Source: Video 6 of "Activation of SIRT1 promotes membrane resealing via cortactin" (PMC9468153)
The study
The authors injure the plasma membrane of cultured cells and isolated mouse muscle fibres with a laser, film the response, and test what the deacetylase SIRT1, its activator resveratrol and the actin-binding protein cortactin do in it.

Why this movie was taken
It belongs to the SIRT1 knockdown experiment. C2C12 mouse myoblasts were given control (non-targeting) siRNA for 48 h and treated with resveratrol; the companion movie shows vehicle (DMSO). That this one is the resveratrol condition is inferred from the order of the videos in the text. Green is FM 1-43, a membrane-impermeable dye in the medium, used to follow dye entry into the injured cell. The red mark is the laser target (405 nm, 1 µm × 1 µm area, 15 irradiations over about 20 s). Single confocal view, 100× objective. By the methods, images were taken every 5 s for 20 s before injury, during or just after the injuries, and every 5 s for 4 min afterwards. No clock or scale bar is seen in the frames supplied.

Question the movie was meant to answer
In a resveratrol-treated cell with control siRNA, does FM 1-43 signal change after laser injury, where, and over what time?

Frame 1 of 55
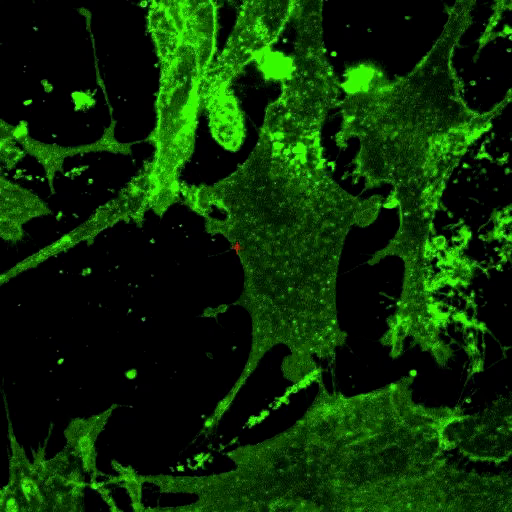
The targeted myoblast is still intact: its plasma membrane is holding FM 1-43 out of the cytoplasm, and no dye has concentrated at the laser mark on the cell's free, inward-curving edge. FM 1-43 barely fluoresces in water but brightens when it inserts into lipid. Because it cannot cross the bilayer, it should stain the outer leaflet and whatever membrane the cell takes up by endocytosis. The fine puncta across this spread cell and the brighter cluster toward its upper arm are therefore probably endocytic vesicles, and the faint haze between them probably comes from surface membrane in or near the focal plane. Some neighbours are much brighter, including one compact body with strongly labelled internal structures. They may be leaky or dying, or simply thicker, so the useful baseline is the target cell itself.

A laser hole would let in calcium and dye, and the dye would then light up internal membranes. In other cells, calcium recruits annexins, vesicles and actin to close such a wound. Control siRNA should leave SIRT1 in place for resveratrol to activate, and the study asks whether SIRT1 and cortactin aid this repair. Fast resealing should keep dye entry local and brief, whereas failure should let it keep spreading.

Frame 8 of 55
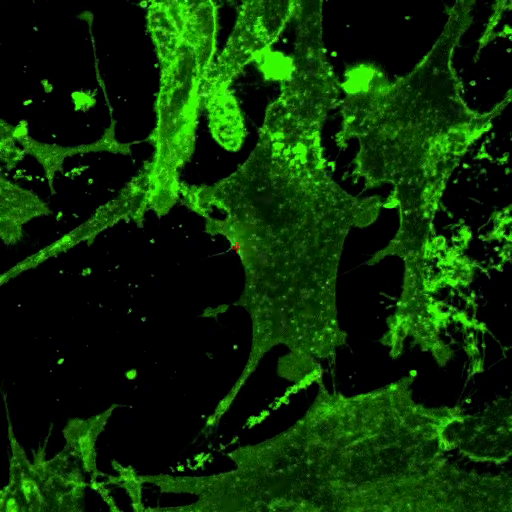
The laser has now breached the target myoblast, and FM 1-43 is entering at the wound. The membrane held the dye out through frame 5. Signal first concentrated at the targeted edge in frame 6, and by frames 7 and 8 it had become a soft patch reaching a short way into the adjacent cytoplasm. At the stated 5 s interval, that is about 10 s of spread.

The dye probably lights up ER and other internal membranes just behind the hole; binding to them would slow its diffusion and keep the patch local. Calcium entering by the same route could also drive vesicles to fuse or membrane to fold there, adding dye-accessible lipid, and FM 1-43 alone cannot separate these from leakage. The rest of the cell keeps its dim, punctate staining and the neighbours do not brighten, so this is a local injury response. Whether the membrane is resealing is still open: that needs the patch to stop growing.

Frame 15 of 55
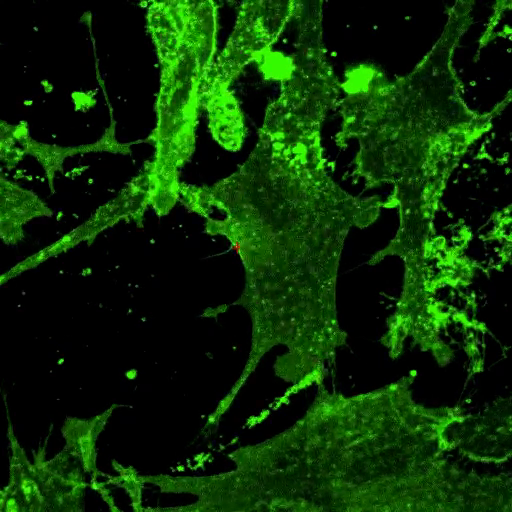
The wounded myoblast keeps taking up FM 1-43, and the dye is still advancing into the cell. The rim itself stops brightening by about frame 12, at roughly twice its starting signal. Deeper cytoplasm continues to fill: the zone just behind the patch rises at every step, and by frame 15 a weak rise has reached the middle of the body and the cytoplasm beside the nucleus, while the far side and neighbouring cells have not changed. Averaged over the cell body, signal is up about 15%, compared with about 4% at frame 8.

A level rim with a moving front therefore does not show that the hole has closed. Membranes at the wound may simply have come to balance with the dye there, while dye passes on to ER and other membranes behind them, slowed by binding. If the roughly 20 s of repeated irradiation overlapped the first post-injury frames, part of the early rise may reflect fresh damage rather than slow resealing.

The fine process at the wound, which brightened with the first dye entry, labels progressively outward from its base. Similar processes on a neighbour do not, so dye or labelled membrane probably spreads along it. The injured rim does not move and no compact cap forms; actin and cortactin are unlabelled, so their part cannot be judged.

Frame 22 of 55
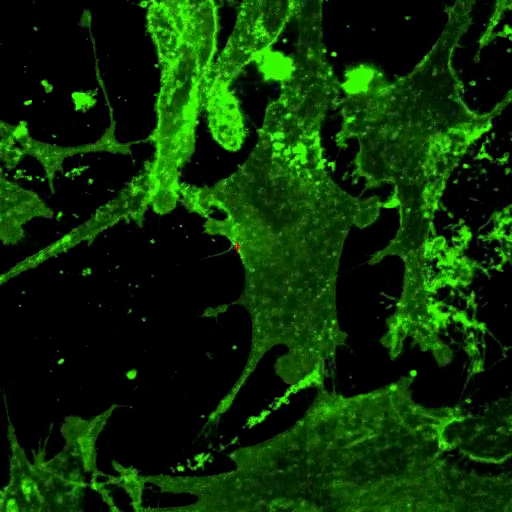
The wounded myoblast is still loading FM 1-43, although the rim has levelled off. Over this 35 s or so at the stated rate, signal at the injured edge barely changes, yet label spreads through the middle of the body and the region over the probable nucleus and begins to rise toward the far side. The body's average gain grows from about 15% to 22% while uninjured neighbours stay level or dim slightly, so lamp or focus changes do not explain it.

Because the rim keeps its label while the interior gains, dye moving inward from the first patch cannot by itself account for the increase. Some must still be arriving, most simply through a hole that is not fully sealed, although dye coming in from parts of the cell above or below the focal plane could contribute. Entry is slower than in the previous interval, which fits a narrowing wound, membranes near the hole approaching saturation, or both. In other myoblasts a plateau in dye gain is taken as successful repair and unabated gain as failure [PMC7432481]; this cell lies between them so far.

The wound edge and its fine process hold their place. The rounded lobe on the side away from the wound becomes more pointed, probably through actin-driven edge movement.

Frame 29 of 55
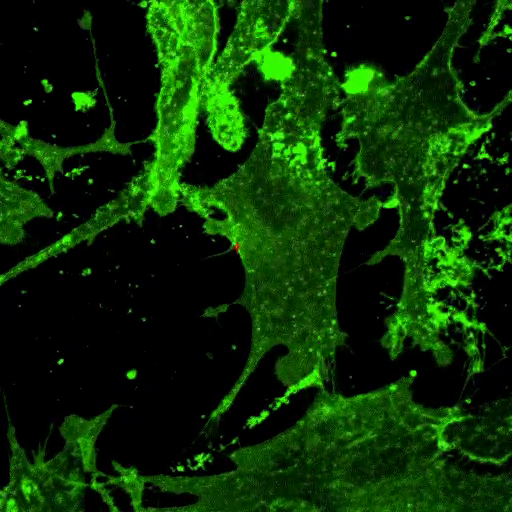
FM 1-43 continues to work its way across the wounded myoblast, though gain is now slow. Over another 35 s or so at the stated rate, the rim stays level while the middle of the body, the side away from the wound and the region over the probable nucleus all brighten a little more. The body's average gain reaches about 26%, from 22%, while uninjured neighbours drift slightly down.

The slowing is consistent with a wound that has become very small, but not with entry that ended in the first half minute. Redistribution of trapped dye should lower the signal near the wound as the rest rises, and no such fall is seen. A shrinking leak, plus diffusion along internal membranes, explains both the steady rim and the filling interior. Saturation of membranes near the wound could also hold the rim steady.

The nucleus now shows as a dark oval because the cytoplasm around it has brightened more; its own region has risen too, probably from labelled membrane just above, below or around it. The margin and fine process persist, so the cell shows no sign of collapse. Its bright upper cluster predates the injury and should not be counted as uptake.

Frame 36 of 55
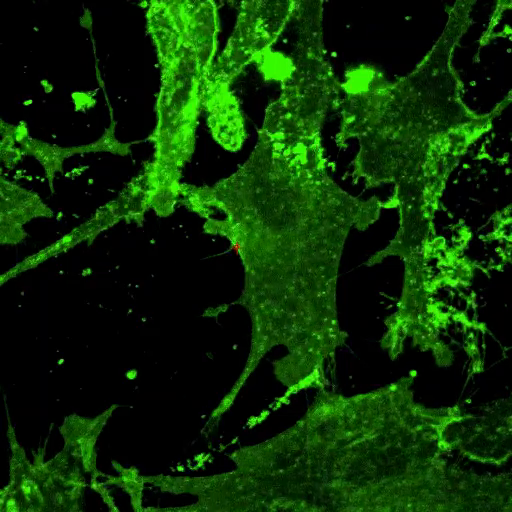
The wounded myoblast is now filling only slowly. Two and a half minutes after dye first appeared, at the stated rate, the rim and the cytoplasm just behind it are level, while the far side of the body still gains a little label. The average gain reaches about 30%, compared with 26% at the previous frame. Part of that step comes from a jump between frames 30 and 31 that resembles an image-compression refresh, so the true gain is probably smaller.

The gradient from the wound into the cell is flattening from the far end, as deeper membranes catch up with a rim that stays bright. That fits a leak near its end and dye equilibrating through the ER and other membranes, though FM 1-43 cannot say how much is fresh entry.

The cell also looks viable. Its body stays spread, and the lobe on the side away from the wound becomes notched and angular, probably through ongoing actin-driven edge movement, which a cell flooded with calcium would struggle to sustain. This says nothing specific about cortactin, and whether resveratrol matters here still depends on the vehicle movie.

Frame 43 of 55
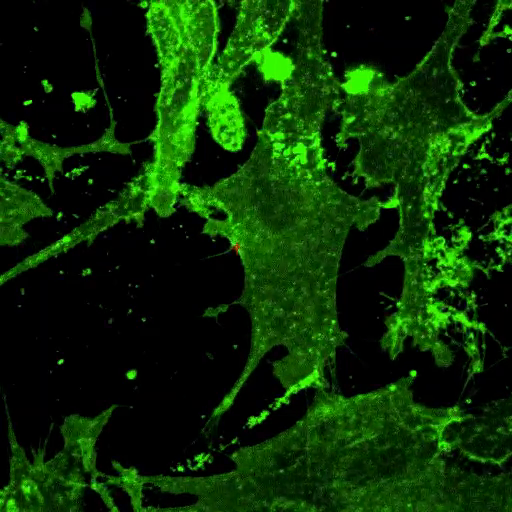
FM 1-43 gain in the wounded myoblast has nearly levelled off for the cell as a whole. About three minutes after dye first appeared, at the stated rate, the rim and the cytoplasm just behind it hold steady, and only the far side still rises by a few percent. The body's average gain moves only from about 30% to 31%, or by about two points if the slight dimming of uninjured neighbours is allowed for.

The wound zone therefore blends into the cytoplasm mainly because the rest of the cell has caught up. A plateau of the whole body, unlike the earlier plateau at the rim, is what a sealed or very small hole should produce. It could also mean that the accessible membranes are close to filled, so it does not settle the point alone.

The fine process beside the wound and the cell's spread outline persist, so there is still no late rupture or collapse. A thin uninjured neighbour subtly reshapes its tip near the bright elongated cell, probably through ordinary actin turnover. Small edge movements therefore occur without injury, and those noted earlier in the target suggest viability, not a repair response.

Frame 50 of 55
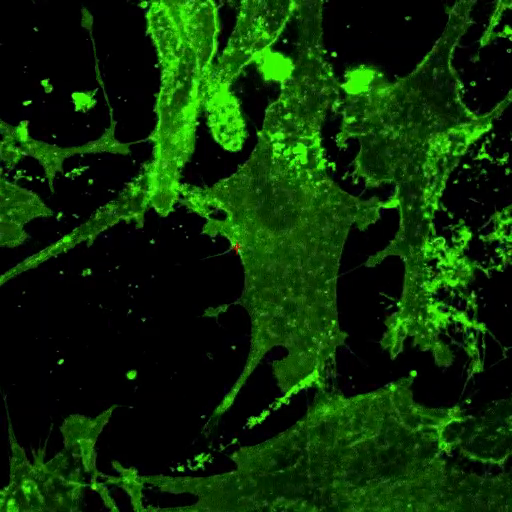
The wounded myoblast shows no clear net FM 1-43 gain over this interval, more than three and a half minutes after dye first appeared at the stated rate. The body's average signal is level, while the rim and the zone just behind it now dim by several percent more than the uninjured neighbours. The far cytoplasm holds or rises very slightly.

A falling wound zone with little further rise elsewhere is the first pattern here that redistribution of trapped dye, with some bleaching, can explain without new entry. It favours a closed or very small hole late in the film.

The probable nucleus remains a dark oval in an evenly stained cytoplasm, but its contrast is no stronger than at frame 43, so dye is not building up further around it. Uninjured neighbours also lose some of their fine surface puncta and dim slightly, so a small focus drift or bleaching may contribute to the late evening-out. It cannot explain the earlier brightening, which began when the neighbours were steady. The injured margin and its fine process remain in place, without showing what closed the wound or whether resveratrol helped.

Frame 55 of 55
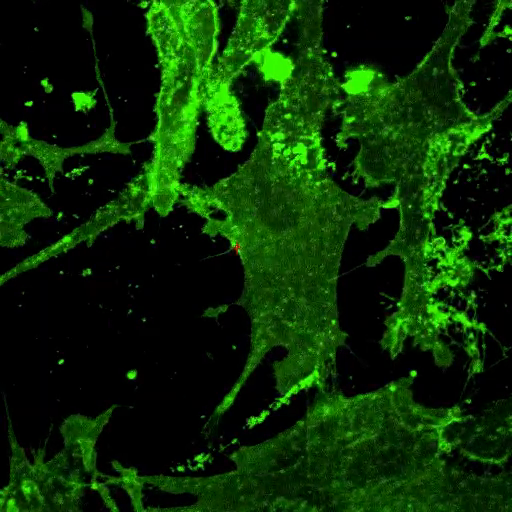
The wounded myoblast ends the movie without net FM 1-43 gain, about four minutes after dye first appeared at the stated rate. The target and several neighbours dim together by a few percent in the last frames, which points to bleaching, focus or display rather than a change in the wound. Label is still strongest along the injured rim and at the base of the side arm, and the probable nucleus remains a darker oval. The spread body and the fine process beside the wound persist, so this cell survives the filmed period without visible collapse.

Across the movie, the rim filled within about 35 s, but dye kept accumulating deeper in the cell for two to three minutes, at a falling rate, before the whole body levelled off. That course best fits a hole that narrowed progressively and was closed or nearly closed late, with slow transport along internal membranes delaying the far cytoplasm. Gradual filling of those membranes could produce a similar plateau. One cell, with neither SIRT1 nor cortactin labelled, cannot show that resveratrol caused this; that needs measured intensities from many cells against vehicle and SIRT1 knockdown.

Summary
An intact plasma membrane keeps FM 1-43 in the medium and outer leaflet. A hole lets it reach internal membranes, where it brightens. The target myoblast excluded the dye through frame 5. Dye appeared at the injured edge in frame 6 and roughly doubled the rim signal by frame 8 (about 10 s at the stated 5 s interval). The rim levelled off by frame 12–13, about 30–35 s after dye first appeared.

The cell as a whole did not level off then. Label moved inward, reaching half of its final rise in mid-body near frame 17 and toward the far side near frame 31. The body's average signal was up about 15% at frame 15, 22% at frame 22, 30% at frame 36 and 31% at frame 43, after which it was flat. Uninjured neighbours stayed level or dimmed. Because the rim did not fade while the interior filled, redistribution alone does not explain the rise up to about frame 36; some dye probably kept entering at a falling rate. Progressive narrowing, with closure or near-closure late in the film, fits best, though saturation of internal membranes could also flatten the curve. In other mammalian cells the initial calcium- and annexin-driven response usually stops leakage within 10–45 s [PMC6802926]; this cell seems slower, but repeated irradiation over about 20 s makes its true starting time uncertain. Neither calcium nor any repair protein was labelled.

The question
Yes: FM 1-43 signal rose in the injured cell, first at the targeted edge (frames 6–8), then in adjacent cytoplasm and the base of the side arm (frames 8–15), then across most of the body (frames 15–43). The rim's rise took about 35 s, the whole-body rise about three minutes. Only about half of the total gain had occurred by frame 15. Frames 5, 15 and 43 show the course best.

The movie answers where and when well, except that image spacing during the irradiations is not shown: in an earlier study with the same kind of assay, images were taken after each injury or after all of them [PMC6594621]. That study also found more dye uptake in C2C12 cells when SIRT1 was inhibited or knocked down. In the companion Video 5, probably vehicle, the one injured cell gained proportionally more dye and was still rising at the end, but its field brightened too. The pair is suggestive only; showing that resveratrol or SIRT1 limited entry requires many cells.

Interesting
1. The rim levels off by frames 12–13 while the rest of the cell keeps filling until about frame 43. A shrinking leak feeding slow diffusion along internal membranes would explain both. I am confident of the two time courses, since neighbours do not share them, and moderately confident that entry continued. Removing dye from the medium at different times after injury, with z-stacks and an ER marker, would separate new entry from redistribution.

2. The fine process at the wound brightens abruptly at its base in frame 6 and labels outward through about frame 15, while fine processes on a neighbour do not. Dye or labelled membrane may spread into it from the wound, or it may be a filopodium or retraction fibre gaining membrane. I am confident of the timing, less so of the cause. Live actin and membrane markers in 3D, with sham-irradiated controls, would test this.

3. Rounded lobes away from the wound become angular: the one on the far side turns pointed by frame 22 and notched by frame 36, and the lower one changes by frame 43. Blebs or ruffles may be turning into flatter protrusions, perhaps helped by spreading calcium. I am fairly sure of the shape change but not of its link to injury, as neighbours also remodel. Calcium imaging with actin, in injured and uninjured cells, would test it.

